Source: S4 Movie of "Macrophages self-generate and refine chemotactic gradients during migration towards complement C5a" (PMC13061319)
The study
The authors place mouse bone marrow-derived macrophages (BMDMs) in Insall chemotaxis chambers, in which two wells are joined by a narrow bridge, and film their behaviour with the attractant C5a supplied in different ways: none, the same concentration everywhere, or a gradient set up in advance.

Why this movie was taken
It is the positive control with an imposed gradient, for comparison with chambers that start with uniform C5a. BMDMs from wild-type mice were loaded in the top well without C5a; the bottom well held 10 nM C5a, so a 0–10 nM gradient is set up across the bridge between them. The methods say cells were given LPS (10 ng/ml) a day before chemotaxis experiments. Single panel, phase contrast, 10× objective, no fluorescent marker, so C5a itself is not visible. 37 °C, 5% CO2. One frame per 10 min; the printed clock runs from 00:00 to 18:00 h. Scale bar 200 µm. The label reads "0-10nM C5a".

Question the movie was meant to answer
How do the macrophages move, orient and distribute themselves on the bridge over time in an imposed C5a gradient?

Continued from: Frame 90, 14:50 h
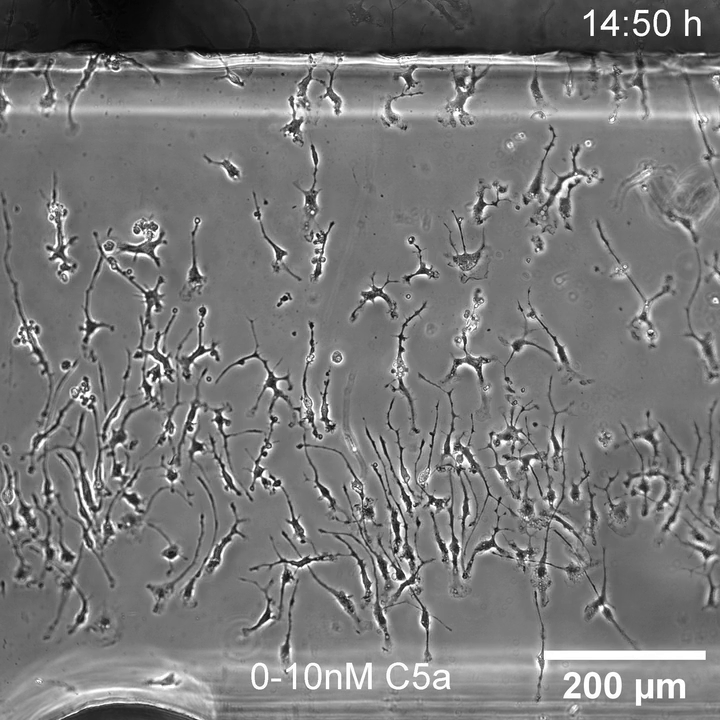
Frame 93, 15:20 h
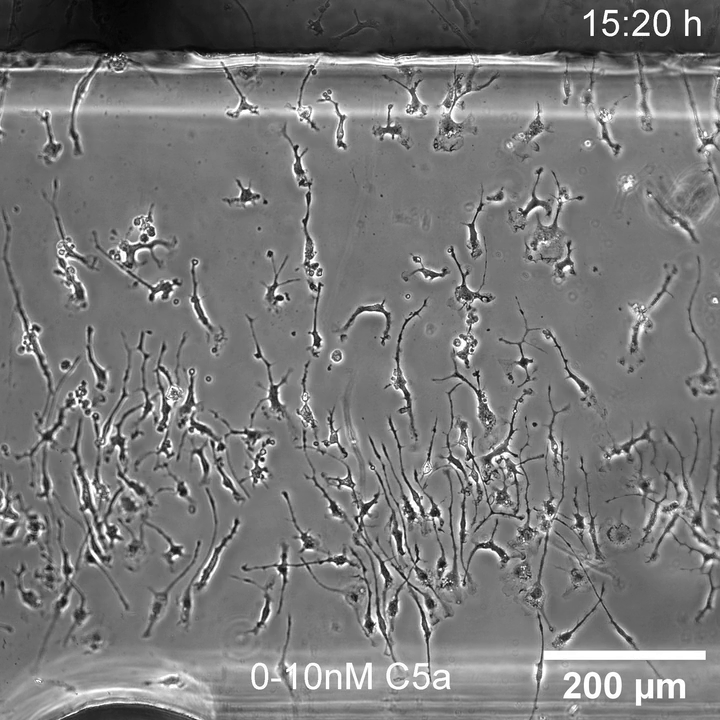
The macrophages behind the band keep climbing toward it, and several settle on a single tail. One forked follower drops its side arms by 15:00, opens a thin lamella toward the source and gains about 65 µm. Its tail end comes in by about 100 µm, so here body advance and rear release are coupled, unlike the abrupt tail release seen earlier. Another draws in its long side arm but its body gains little: resolving polarity need not give immediate speed. A third withdraws its source-facing front by about 30 µm and turns crosswise.

Newer recruits string nose to tail along one path, the foremost gaining roughly 80–90 µm, perhaps guided by contact as well as C5a. A nearby follower instead meets a small dark particle, loses its long tail and sprouts several arms. It may be pausing to handle debris, a competing macrophage task, though no engulfment is visible.

The main front gains only about 10–45 µm, yet the band becomes deeper rather than denser: arriving followers add to its rear, so the population is extending back from the front instead of compacting.

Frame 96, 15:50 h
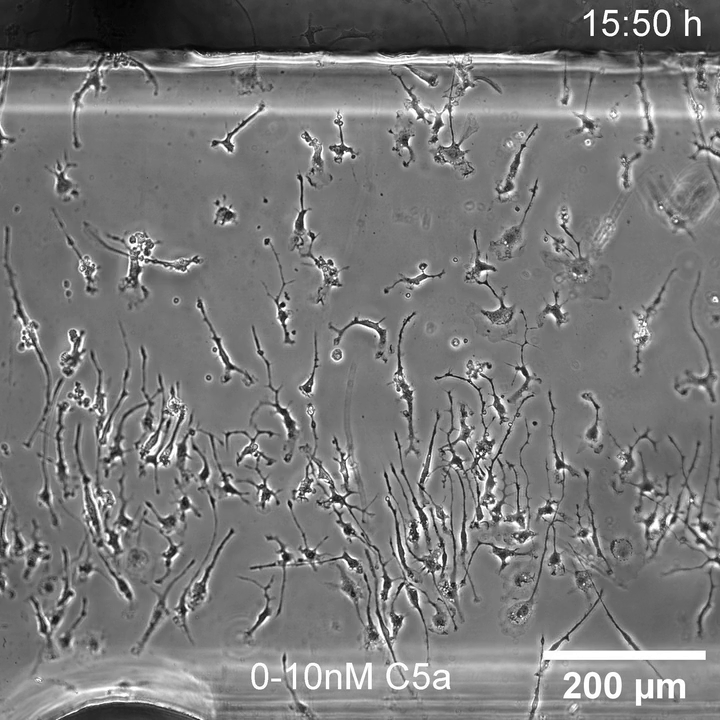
The macrophages behind the band largely keep advancing, but each follows its own course. The nose-to-tail string breaks up: its leader suddenly loses its long tail by 15:30, branches briefly, then forms a single source-facing front and new tail, gaining about 55 µm overall. The second cell veers sideways with little gain, while the third advances about 65 µm. My suggestion of contact guidance is thus weakened; any guidance was transient.

The follower that met a dark particle drops its splayed shape and extends a front about 45 µm toward the source, leaving the particle alongside. The contact may have distracted it, but no uptake is visible. Elsewhere, a cell touching neighbours turns crosswise and loses roughly 35 µm. Another draws in its tail as its body advances about 55 µm, probably myosin-driven retraction keeping pace with Rac/Arp2/3-driven protrusion.

The main front gains little, but it now stands within about 20–60 µm of the bridge's source-side edge, so it has little bridge left to cross. A central process retracts, while long-tailed leaders pass beyond that edge toward the C5a well. Continued up-gradient movement behind the band still suggests a readable cue there.

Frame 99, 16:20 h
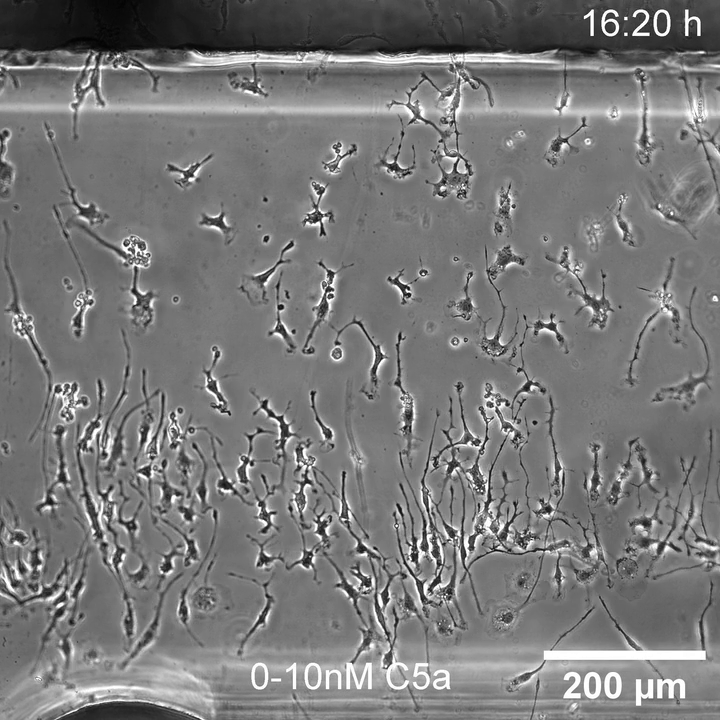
The macrophages behind the band keep advancing up-gradient, and this interval shows that letting go of the rear can briefly cost a cell its polarity. One follower draws in its tail by about 60 µm, turns sideways, compacts into a spiky body by 16:10, then elongates toward the source, its front about 40 µm farther on. Another, entering the band, loses nearly 90 µm of tail and becomes multi-branched while its body gains only about 25 µm. Myosin-driven retraction probably returns membrane and actin that several fronts then compete for.

Elsewhere one front wins more smoothly. A splayed cell withdraws its side arm as a fan opens toward the source and its body gains about 50 µm; the arched cell straightens up-gradient from its still-attached end.

The main front, already close to the bridge's end, gains little. One elongated leader flattens into a disc without advancing, and a crosswise cell slides about 80 µm sideways toward neighbours, while a few leaders go on past the edge. Direction sensing thus looks less consistent there: a flatter gradient, saturated receptors or crowding could each divert cells.

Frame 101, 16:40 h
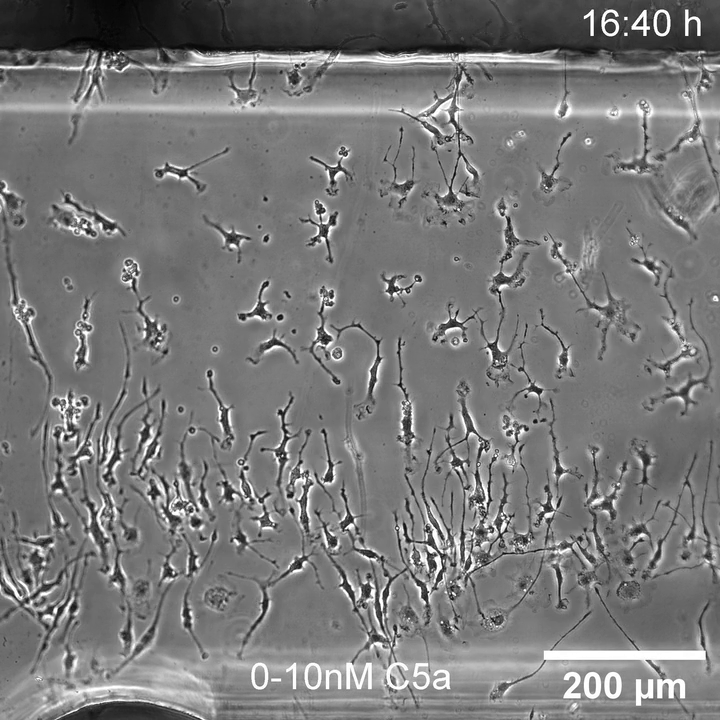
The macrophages behind the band show that releasing the rear does not by itself erase polarity, which qualifies my last note. One follower loses roughly 90 µm of tail by 16:30, yet keeps pointing to the source and gains about 40 µm. Two others nearby do lose theirs: one withdraws its source-facing fan, slims and ends three-armed; its neighbour forks, drops its tail and becomes a crosswise arch. The outcome probably depends on whether Rac/Arp2/3 activity is already concentrated at one front.

Another follower pushes out a thin lamella about 45 µm by 16:30, then its body moves up. The cluster of round, bright bodies behind it stretches and divides between it and a neighbour, part travelling on each cell. These may be blebs or apoptotic fragments; the traction is visible, but uptake is not.

The main front, near the bridge's end, gains only about 10–25 µm, while entry from the C5a-free well continues and the band stays about as deep as before.

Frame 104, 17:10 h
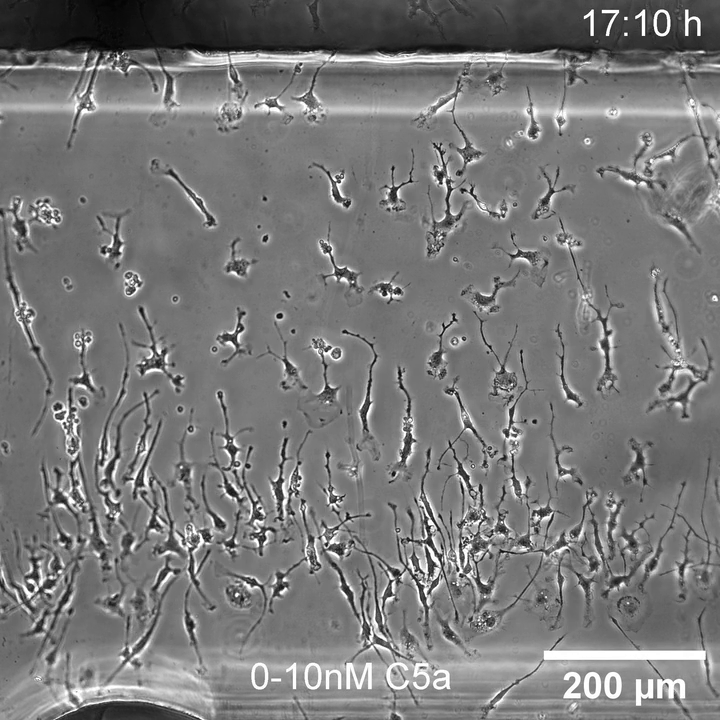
The macrophages behind the band show that lost polarity is readily regained, so the branching I linked to rear release is mostly a passing state. A crosswise, many-armed arch slims by 16:50, points to the source and carries its body about 40 µm up-gradient. A larger splayed cell first opens a lamella sideways, then favours a source-facing front and withdraws its side arm by 17:10, also gaining about 40 µm. Probably Rac/Arp2/3-driven fronts compete, and the C5a gradient biases which one survives. Two stacked cells do the reverse: the lower withdraws its source-facing process, and both spread crosswise, gaining about 20 µm.

Two followers leave clusters of round, bright bodies behind, while another carries its cluster on its tail, advances about 70 µm and opens a thin lamella toward the source. Shedding suggests attachment rather than uptake.

More recruits line the entrance, many pointing up-gradient. At the bridge's far end the main front gains little, and two broad, tailless discs behave differently: one slides about 25 µm sideways without climbing, while the other, equally flat, gains about 20 µm. A flat shape there is thus no sure sign that a cell has stopped reading C5a.

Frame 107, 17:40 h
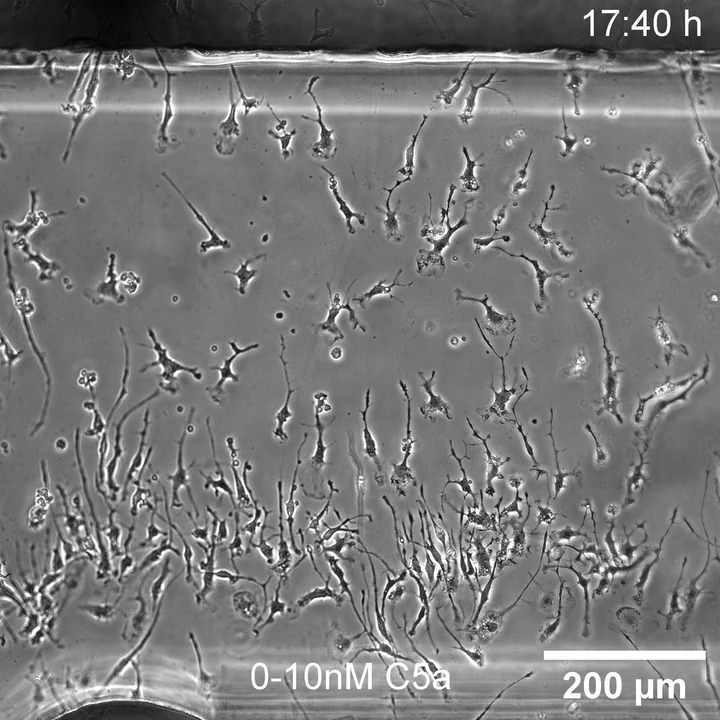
The macrophages behind the band keep climbing toward C5a, and the best-polarised now move front and rear together. One follower advances roughly 70 µm (over 2 µm/min) while its tail end comes in steadily by about 120 µm, leaving it compact but still facing the source. Myosin-driven retraction probably keeps pace with Rac/Arp2/3-driven protrusion here, without the loss of direction seen in some earlier releases.

Other cells regain polarity. Two crosswise cells swing source-facing fronts round and gain about 30–40 µm; a third briefly turns crosswise before realigning. Recovery is not universal: one splayed cell near the band draws out into an oblique, crosswise shape with little net gain.

The follower carrying round, bright bodies leaves one behind but tows the rest about 70 µm, so this load hardly slows it; the partial loss again favours attachment over uptake.

Several recruits near the entrance gain about 50 µm, consistent with a cue persisting there. The main front, close to the bridge's end, gains only about 10–30 µm, while the band's rear moves up somewhat more, so the band now begins to shorten.

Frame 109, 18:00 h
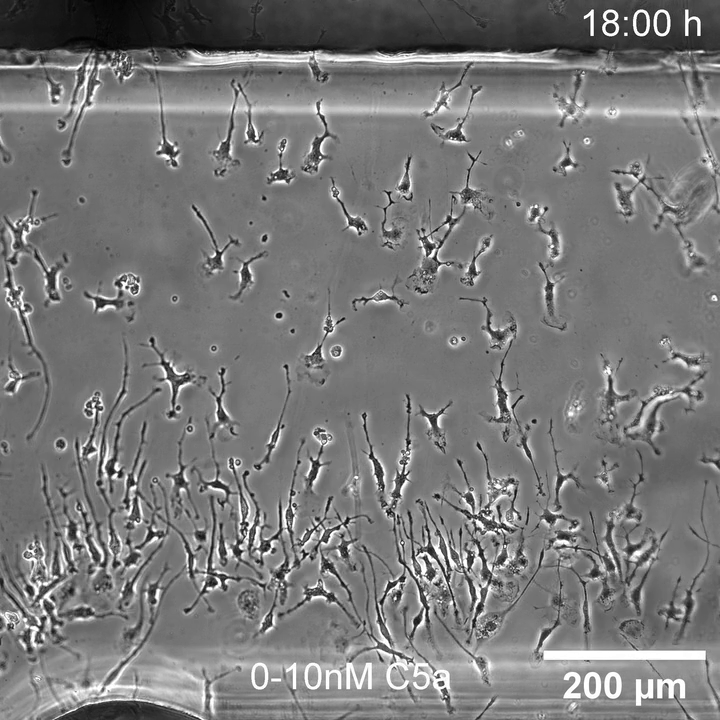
The macrophages end the movie as a dense band against the source-side end of the bridge, followed by a sparser stream that is still climbing. The main front gains only about 10–25 µm, and several cells are past the edge, toward the C5a well.

Behind the band, fronts are again being selected. A three-armed cell becomes a single tail with a thin source-facing lamella and gains about 60 µm, while the neighbour it touched arches crosswise and hardly advances. A forked cell slims and gains about 40 µm. Another loses roughly 60 µm of tail after 17:50 yet keeps a fan toward the source, so abrupt, probably myosin-driven release need not disturb Rac/Arp2/3-driven polarity. Two followers still tow bright bodies about 30–45 µm.

Across 18 h, recovered up-gradient polarity and isolated climbers together support chemotaxis over crowding alone; without C5a, in the study's control, cells enter too but wander with almost no net direction. Over the last three hours the stream behind the band stays more directed, about three steps in four toward the source, than the band at the bridge's end, about three in five. Running out of bridge is the simplest reason the front stopped; crowding, a flatter gradient or receptor saturation may add to it and cannot be separated with C5a unseen.

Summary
Macrophages loaded in the C5a-free well cross the bridge toward the 10 nM C5a well. From other work, C5aR1 signalling through Gi biases Rac/Arp2/3-driven protrusion up-gradient while myosin retracts the rear; the shapes here fit that, though no molecule is visible. The bridge is nearly empty at 00:00. The first newcomers arrive between 01:00 and 01:10, as cells in the well elongate, a delay that fits gradient build-up, attachment or polarisation. By 05:00 most cells face the source with trailing tails, and they advance as a front at about 1 µm/min, thinning behind by 06:50. By 09:30 the bulk front has just passed mid-bridge, with some leaders flattened into discs. Leaders then near the C5a well (11:10–13:20), while stalls, branching and repolarisation make individual progress stop-start. New macrophages keep entering, and single followers often outpace the front; the band deepens until about 15:30, then shortens a little. The front slows gradually and nearly stops after about 15:30, when it is close to the bridge's source-side edge. By 18:00 a dense band sits there, with several cells past the edge and a sparser stream still climbing behind.

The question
The macrophages move persistently up the imposed gradient, mostly orient with a front toward the source and a tail behind, and become distributed as a dense band trailed by a sparser stream. The movie answers this clearly at the population level: compare the empty bridge at 00:00, the band's front just past mid-bridge at 09:30, the advanced band at 13:20 and 15:50, and the crowd beside the source at 18:00. Isolated climbers and sparse followers argue against crowding alone. The study's other movies help: without C5a, cells also enter but reach less than half as far by 18 h and wander almost without direction, and the C5aR1 blocker PMX-53 keeps cells spread over the bridge much longer than the same gradient alone. It answers only partly why: C5a is unseen, and in uniform C5a a similar band with directed followers forms, so the pattern alone cannot show how far the cells reshape the gradient. The front stops where the bridge ends, so its halt is not evidence of lost sensing.

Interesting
1. The macrophages keep a dense band even with an imposed gradient, while sparse followers stay directed behind it, in the last three hours more so than the band at the bridge's end. In Dictyostelium, attractant breakdown bends imposed chamber gradients into steeper local ones [PMC4794234]; the band here may likewise deplete C5a yet leave a readable cue, or crowding at the bridge's end may disturb the front. The pattern is clear, the cause uncertain. Labelled C5a, varied cell density and C5aR1-deficient cells mixed with wild type would test this.

2. Tails of 100 µm or more often release abruptly; some cells keep their polarity, others branch and recover. Rear adhesion may limit speed, and prior front strength may decide the outcome. Macrophages lacking RhoA and RhoB retract their tails poorly [PMC4848558], so Rho–myosin tension is a likely part. The events are fairly certain, the mechanism here a guess. Image Rac and myosin reporters, with integrin or ROCK inhibition and with or without LPS.

3. Some macrophages tow clusters of round, bright bodies, sometimes shedding or sharing them, with little loss of speed. They may be attached apoptotic cells, fragments or blebs. Towing is convincing, identity unknown. Annexin V, a membrane dye and a pH-sensitive uptake probe would distinguish these.

